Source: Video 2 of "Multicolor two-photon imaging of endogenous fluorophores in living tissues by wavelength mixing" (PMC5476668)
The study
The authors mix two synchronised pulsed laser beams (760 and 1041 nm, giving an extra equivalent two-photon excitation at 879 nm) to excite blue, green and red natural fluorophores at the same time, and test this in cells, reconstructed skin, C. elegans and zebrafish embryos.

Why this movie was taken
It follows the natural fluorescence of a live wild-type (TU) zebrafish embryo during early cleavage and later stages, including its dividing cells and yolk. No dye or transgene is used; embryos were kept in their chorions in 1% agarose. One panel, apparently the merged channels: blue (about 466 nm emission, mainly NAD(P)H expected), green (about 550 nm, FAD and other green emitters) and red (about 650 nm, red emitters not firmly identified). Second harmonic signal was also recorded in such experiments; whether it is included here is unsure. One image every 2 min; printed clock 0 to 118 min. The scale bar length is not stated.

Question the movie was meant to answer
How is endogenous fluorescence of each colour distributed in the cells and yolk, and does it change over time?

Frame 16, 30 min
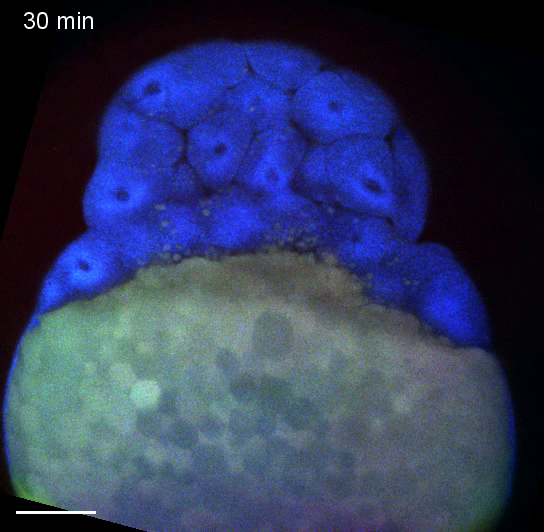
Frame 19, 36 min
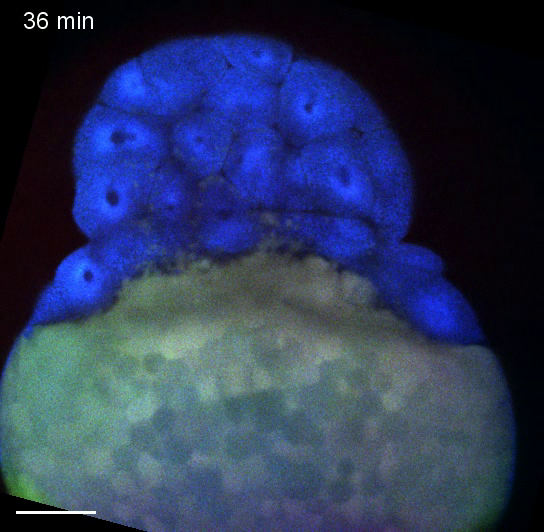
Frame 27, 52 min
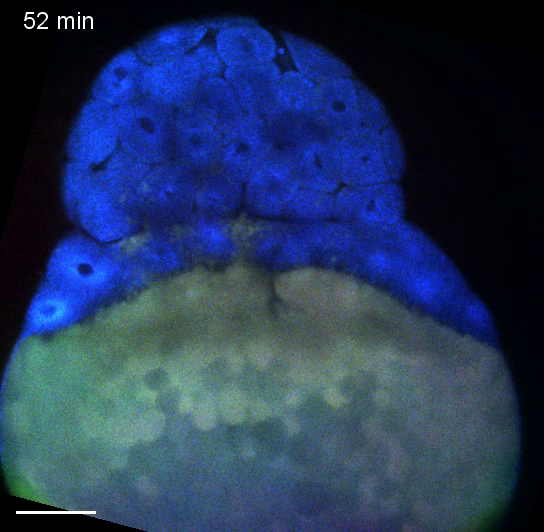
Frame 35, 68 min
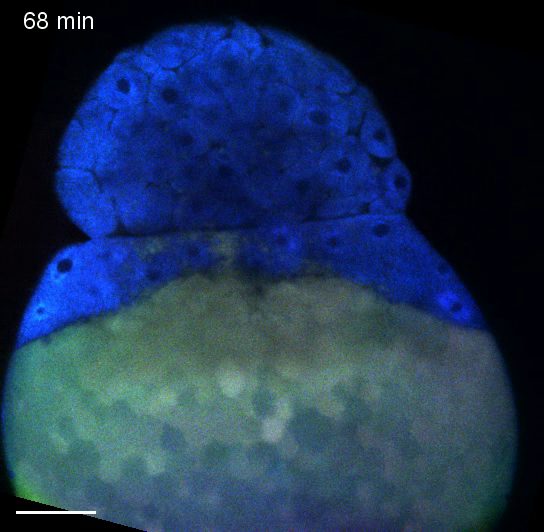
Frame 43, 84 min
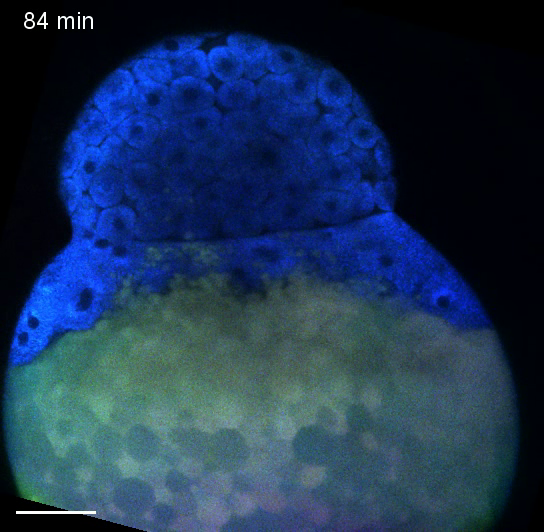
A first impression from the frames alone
Unusually early and thick shared-cytoplasm layer. Seen: a nearly continuous boundary separates a yolk-side layer by about 40 min. Two nuclei share marginal cytoplasm without a visible membrane by 50 min and three by 58-60 min. The layer is several nuclei thick at the margins, and the cap stands on it like a mushroom. Established: the yolk syncytial layer normally forms near the mid-blastula transition, when marginal blastomeres collapse. Inference: multinucleate cytoplasm seems to precede the apparent marginal collapse at 70-74 min. It may arise first by incomplete cytokinesis of yolk-open cells, with collapse adding nuclei later. Confinement, temperature or light dose could also disturb cytokinesis.

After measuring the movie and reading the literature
Yolk-edge cells merge near schedule, not early
In the one edge region that could be measured in this living zebrafish embryo, cells said to be already merged still look separated, and the separations fade later, close to the time when zebrafish edge cells normally merge with the yolk.

The tests that would settle this, a membrane label in 3D, dye in the yolk and unexposed siblings, cannot be run on this movie. What follows is one plane of one embryo, with merging measured in one wedge and three nuclear pairs.

In zebrafish the cells at the edge of the cap stay open to the yolk for several cleavages, then collapse into it to form the yolk syncytial layer. The first reader thought this embryo made a many-nucleus layer early, by 40-60 min, before that collapse.

The layer is there. From about 34-40 min a dark line separates yolk-side cytoplasm from the cap, which later stands on it like a mushroom. The claim of shared nuclei at 50 and 58-60 min does not hold in the wedge that can be measured. Simple brightening hides its structure. With local contrast, a band ending in a surface notch lies between the two nuclei at 44-50 min; the upper cell divides, a gap parts its daughters at 58-60 min, and three partitioned units appear at 60-62 min. Blue dips exceed the noise limit in 6 of 13 pair-frames up to 64 min and 0 of 12 afterwards; green in 11 of 13, then 3 of 12, none from 70 min. Half the early blue values are therefore within noise, and the colours differ by a few minutes on the outer pair. The notch and persistence carry the argument. Sharing may begin at 66-70 min, a few minutes before the collapse the reader placed at 70-74 min.

Is that early? The movie starts at the 16-cell stage. Divisions recur about every 15 min by eye, which puts the merging near the 256-to-512-cell transition, about 2.7 h (inferred). One paper gives about 2.5 h, by marginal-cell collapse; another treats 512 cells as still before it, so a lead of up to one cycle is not excluded. The line at 40 min fits a lower tier made by the sixth cleavage (inferred). Openness to yolk then is normal: dextran given at 64 cells labels marginal cells.

Thickness stays open. The Fig 4c embryo has a thinner central layer, but planes are unknown and frame 1 already shows two tiers. Video 1 cannot resolve partitions.

One hint remains: the newest gap fades first, above noise in 1 of 3 frames. Failed cytokinesis is already in the title of a 2012 paper I could not open. Autofluorescence reports mitochondria, not membrane, so the mechanism is untested. The finding is best read as ordinary development.

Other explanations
1. Early syncytium by incomplete cytokinesis at about the 128-cell stage (about 8%). For: no partitions resolved between central units at 40-50 min; blue A-B dip within noise at 52 min (0.11). Against: band and notch at 44-50 min, green A-B above noise in 4 of 4 frames at 46-52 min. Openness to yolk is normal at this stage and does not by itself make a many-nucleus compartment.
2. Furrow regression as part of the merging at about the 256-cell stage (about 25%, compatible with the best explanation). For: the newest gap (A-C) is above noise at 60 min and in noise by 62-64 min, before B-C. Against: 1 event, 1 plane, 1 of 3 frames above noise; tilt or focus could do it.
3. Light, heat or confinement damage (about 5%). For: repeated two-colour exposure (typically 10 + 40 mW), no unexposed sibling. Against: roughly 15 min rhythm and a normal-looking blastula.
4. Thickness exaggerated by an off-axis section (about 40% as a contributor). For: two tiers already in frame 1, and central nuclei that could belong to the near margin. Against: a broad yolk chord if the bar is 100 um. The Fig 4c embryo has a visibly thinner central layer, which counts for a thick layer in this embryo or section; not measured.
5. Clipping hides partitions at late times (about 15% contributor). For: 8-12% clipped in blue. Against: similar clipping when bands were visible, and green also falls below its limit for all three pairs by 70 min.

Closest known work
Nearest opened: PMC2873407: YSL forms around 2.5 hpf by collapse of marginal cells. Same process; here at about 2.7 h if 0 min is 1.5 hpf (inferred). What is left as new: at most the order in which three partitions fade in one wedge, untested.
PMC12132318 (opened): marginal blastomeres blend into the yolk cytoplasmic layer just before genome activation; cites Kimmel and Law 1985 and Chu 2012.
PMC7416079 (opened): dextran put into yolk just below the embryo at the 64-cell stage labels only marginal cells; treats 512 cells and earlier as before YSL, slightly later than seen here.
PMC12916326 (opened): early cleavage bands stop at the yolk; cells become separated from yolk starting at the 16-cell stage.
PMC12912265 and PMC2198918 (opened): YSL background only, no timing found.
PMC3507218 (Chu et al. 2012; tried, not open): title seen in the reference list in a check, 'Yolk syncytial layer formation is a failure of cytokinesis mediated by Rock1 function in the early zebrafish embryo'. The title names the reader's proposed mechanism; contents not read.

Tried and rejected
Automated dark-hole nuclear counting to date cycles: too noisy, replaced by eye. Colour-ratio tracing gave yolk boundary and chord; layer thickness was read by eye. Simple brightening saturates the left wedge and hides partitions; local normalisation and per-panel stretch show them. The random-line null showed that single-frame dips are marginal. An earlier wording that the partitions are gone by 66 min was dropped: green A-B stays above noise to 68 min. PMC3507225 and PMC3507218 were not available.

